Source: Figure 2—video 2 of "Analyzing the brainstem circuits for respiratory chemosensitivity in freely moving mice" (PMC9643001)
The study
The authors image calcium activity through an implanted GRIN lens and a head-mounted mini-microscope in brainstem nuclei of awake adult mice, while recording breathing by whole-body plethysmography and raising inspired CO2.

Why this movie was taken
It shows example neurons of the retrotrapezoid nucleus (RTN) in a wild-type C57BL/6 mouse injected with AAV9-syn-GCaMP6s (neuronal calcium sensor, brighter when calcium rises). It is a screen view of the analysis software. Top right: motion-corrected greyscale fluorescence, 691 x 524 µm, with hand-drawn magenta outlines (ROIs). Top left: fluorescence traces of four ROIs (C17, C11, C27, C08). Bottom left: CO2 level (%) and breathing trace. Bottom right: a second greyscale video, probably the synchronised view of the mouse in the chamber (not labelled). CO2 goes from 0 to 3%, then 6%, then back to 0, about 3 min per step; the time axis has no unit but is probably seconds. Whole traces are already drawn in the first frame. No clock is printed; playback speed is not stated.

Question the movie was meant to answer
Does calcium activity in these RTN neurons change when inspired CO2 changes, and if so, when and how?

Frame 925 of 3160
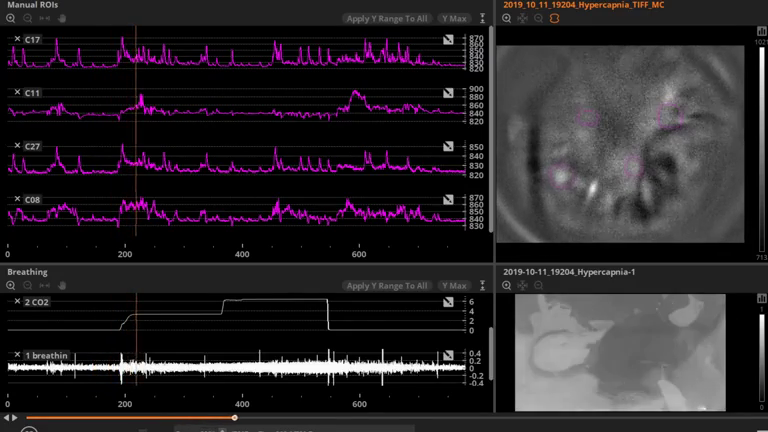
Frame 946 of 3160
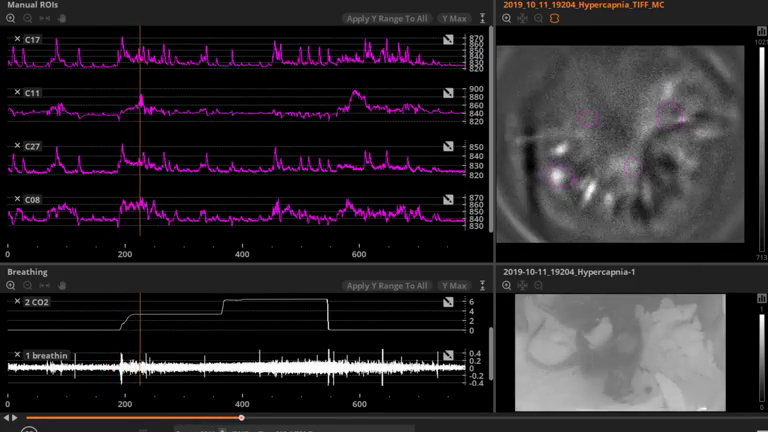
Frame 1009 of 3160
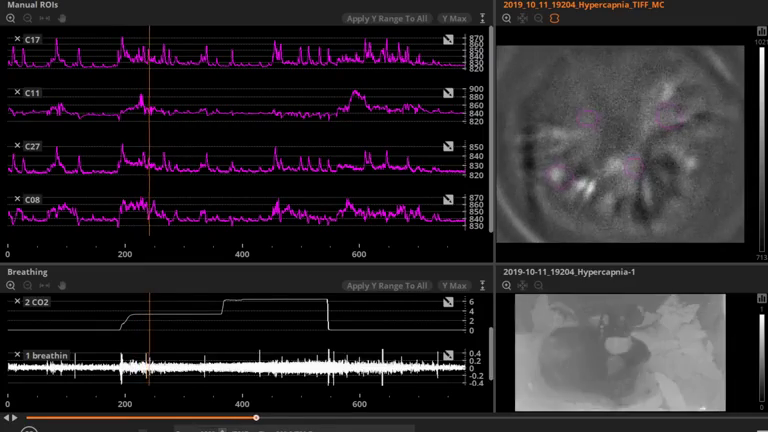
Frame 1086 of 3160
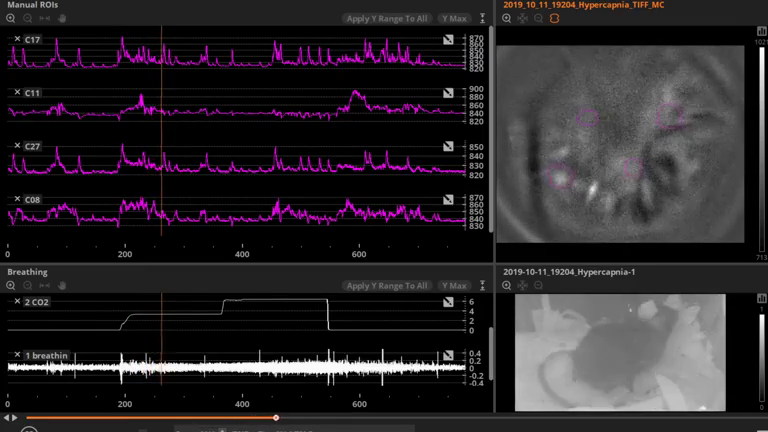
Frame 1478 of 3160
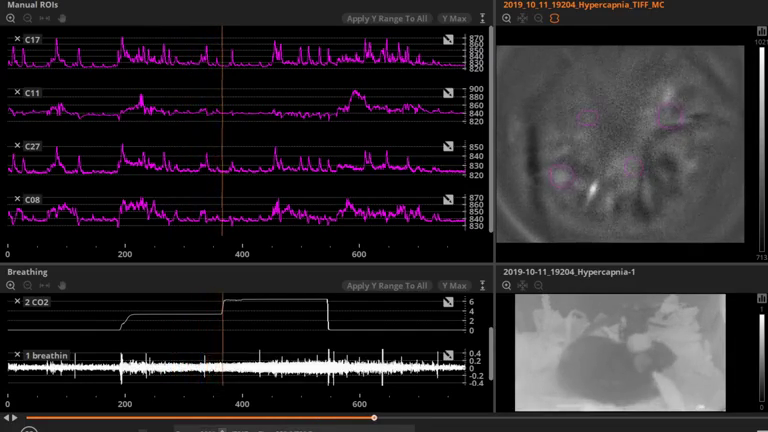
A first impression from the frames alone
A pair of neurons active after CO2 rises to 3% and after withdrawal, but silent through 6% even when the mouse rouses. Seen: C11 and its neighbour light up near 225 to 229 in 3% CO2 and reach their maximum near 592 in room air. C11 stays at or just below baseline throughout 6%. C11 also rises modestly around the room-air movement near 80. At 6%, however, the abrupt turn near 451 is followed by rises in C17, C27 and C08 but not C11. Neither a graded acid response nor a simple arousal response explains this missing event. Inference: high CO2 may gate or inhibit an arousal-driven input to this pair, with release or rebound on withdrawal. Adapting and rebound RTN responses are known from other work; behaviour-driven activity that is suppressed at high CO2 would be a different mechanism. The maximum grows while the mouse is nearly still (about 584 to 591), so passing displacement is a poor explanation.

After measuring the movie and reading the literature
Paired brainstem cells active before and after high CO2
In one mouse, two neighbouring brainstem neurons brighten after inspired CO2 rises to 3% and again after CO2 is removed, but stay flat during 6% CO2 even through one long bout of movement; the paper already plots this pattern as its 'adapting' class.

The test the gating idea most needs, repeated matched stimuli at 0, 3 and 6% CO2, cannot be run on this movie. The nearest substitute is inconclusive. Allowing for the slow signal, the loss of movement coupling at 6% reaches only p=0.067 in C11 and 0.070 in its neighbour; 6% does not differ reliably from 3% or from recovery. A less conservative, within-segment version gave 0.004 and 0.006.

The observation itself stands, for two of two cells in one CO2 episode of one mouse. Pixels in the left outline reproduce trace C11 (r=0.97) and the blob above follows C11 (r=0.95). C11 reaches 205 in 3%, at most 128 in 6%, and 228 about 45 s after withdrawal. The last rise continues as the mouse becomes still. In-plane shift is small, and none of five measured GFP traces rises more than 0.6%, against 6% for C11. Axial focus was not measured.

The single 6% bout (447-550) gave rises of 9 and 14 grey levels, against 42 and 66 in the room-air bout. But two of six bouts outside 6% were nearly as quiet: one at 3% (10 and 16) and one late in recovery (16 and 17, from a raised baseline). Weak responses to movement are therefore not special to 6%.

The comparison neurons also weaken the argument. Fig4-video1 is the same recording with three tonic cells outlined, also plotted in Figure 4A. Of the C17 and C27 peaks, 37 of 41 coincide with that tonic train, including the one at 455, and the train runs even in a still mouse. Only C08 is a useful comparator. C11's dips below baseline also accompany tonic events; correction reveals no hidden response at 6%.

The paper already contains the pattern. This movie is its example of 'excited adapting' neurons, and two Mouse 5 traces in Figure 1-figure supplement 2 match the pair. The authors attribute rebound to suppression by higher CO2 and suggest adaptation, fatigue or feedback inhibition. The nearest other paper I opened, PMC10773801, reports the class again. In the second session of this mouse, plotted adapting cells do show transients in 6%, although cells were not matched.

What is seen is an adapting, rebounding pair. Why it is silent at 6% is untested. Only the possible loss of movement coupling is left as new, from one bout, and I give it 10%.

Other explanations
1) 6% CO2 gates a movement- or arousal-linked input (first reader), ~15% as a contributor. For: slopes 1.64 air, 0.87 at 3%, -0.03 at 6%. Against: interaction p=0.067/0.070, 6% v 3% and 6% v post not significant, 2 of 6 bouts outside 6% also nearly silent; n=1 bout in 6%; CO2 confounded with elapsed time. Matched stimuli, repeats, EEG/EMG cannot be run here. Not exclusive of the EA account.
2) A particular behaviour or breathing feature, absent in the 6% bout, drives the pair, ~25% as a contributor. For: 4 of 7 bouts (71, 191, 560, 590) carry large signals, others do not, at similar motion per frame. Against: the maximum comes as motion falls. Behaviour type was not scored.
3) Focus, displacement or neighbour contamination makes the two peaks, ~7%. For: C11 dips at tonic-cell events; peaks begin in movement. Against: compact bright blobs, small shift, 0 of 5 GFP traces similar. Axial focus untested.
4) Sporadic events falling by chance near the CO2 steps, ~15%. For: three large episodes in one run. Against: EA cells in other mice have similar timing, though selected for it.
Percentages overlap.

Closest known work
PMC9643001 (opened, source): same recording, pattern, class and suppression/rebound reading. PMC10773801 (opened, passages): nearest other paper; same method, EA class with rebound defined again and commonest in RTN before epilepsy. Left as new against both: only a suggested absence of movement coupling at 6%, from one bout and not established statistically. PMC8169115 (abstract only): CO2/H+-sensitive parafacial inhibitory network, a possible mechanism. PMC6325544 (abstract only): adenosine inhibits RTN chemosensitive neurons, a possible mechanism.

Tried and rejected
First trace extraction used a wrong pixel scale, redone in a check. Displacement as cause of the peaks: small shift, no correlation. Neighbour contamination hiding a C11 response at 6%: correction revealed none. C17/C27 as arousal markers: rejected. Motion coupling outside 6% r=0.49, p=0.017; inside r=-0.10, p=0.39, not a test of interaction. First interaction null rejected as unfair, replaced by the equal-slope null, which is not significant under whole-series shifts but is under within-segment shifts. Fig4-video1 as an independent repeat: rejected, same recording.

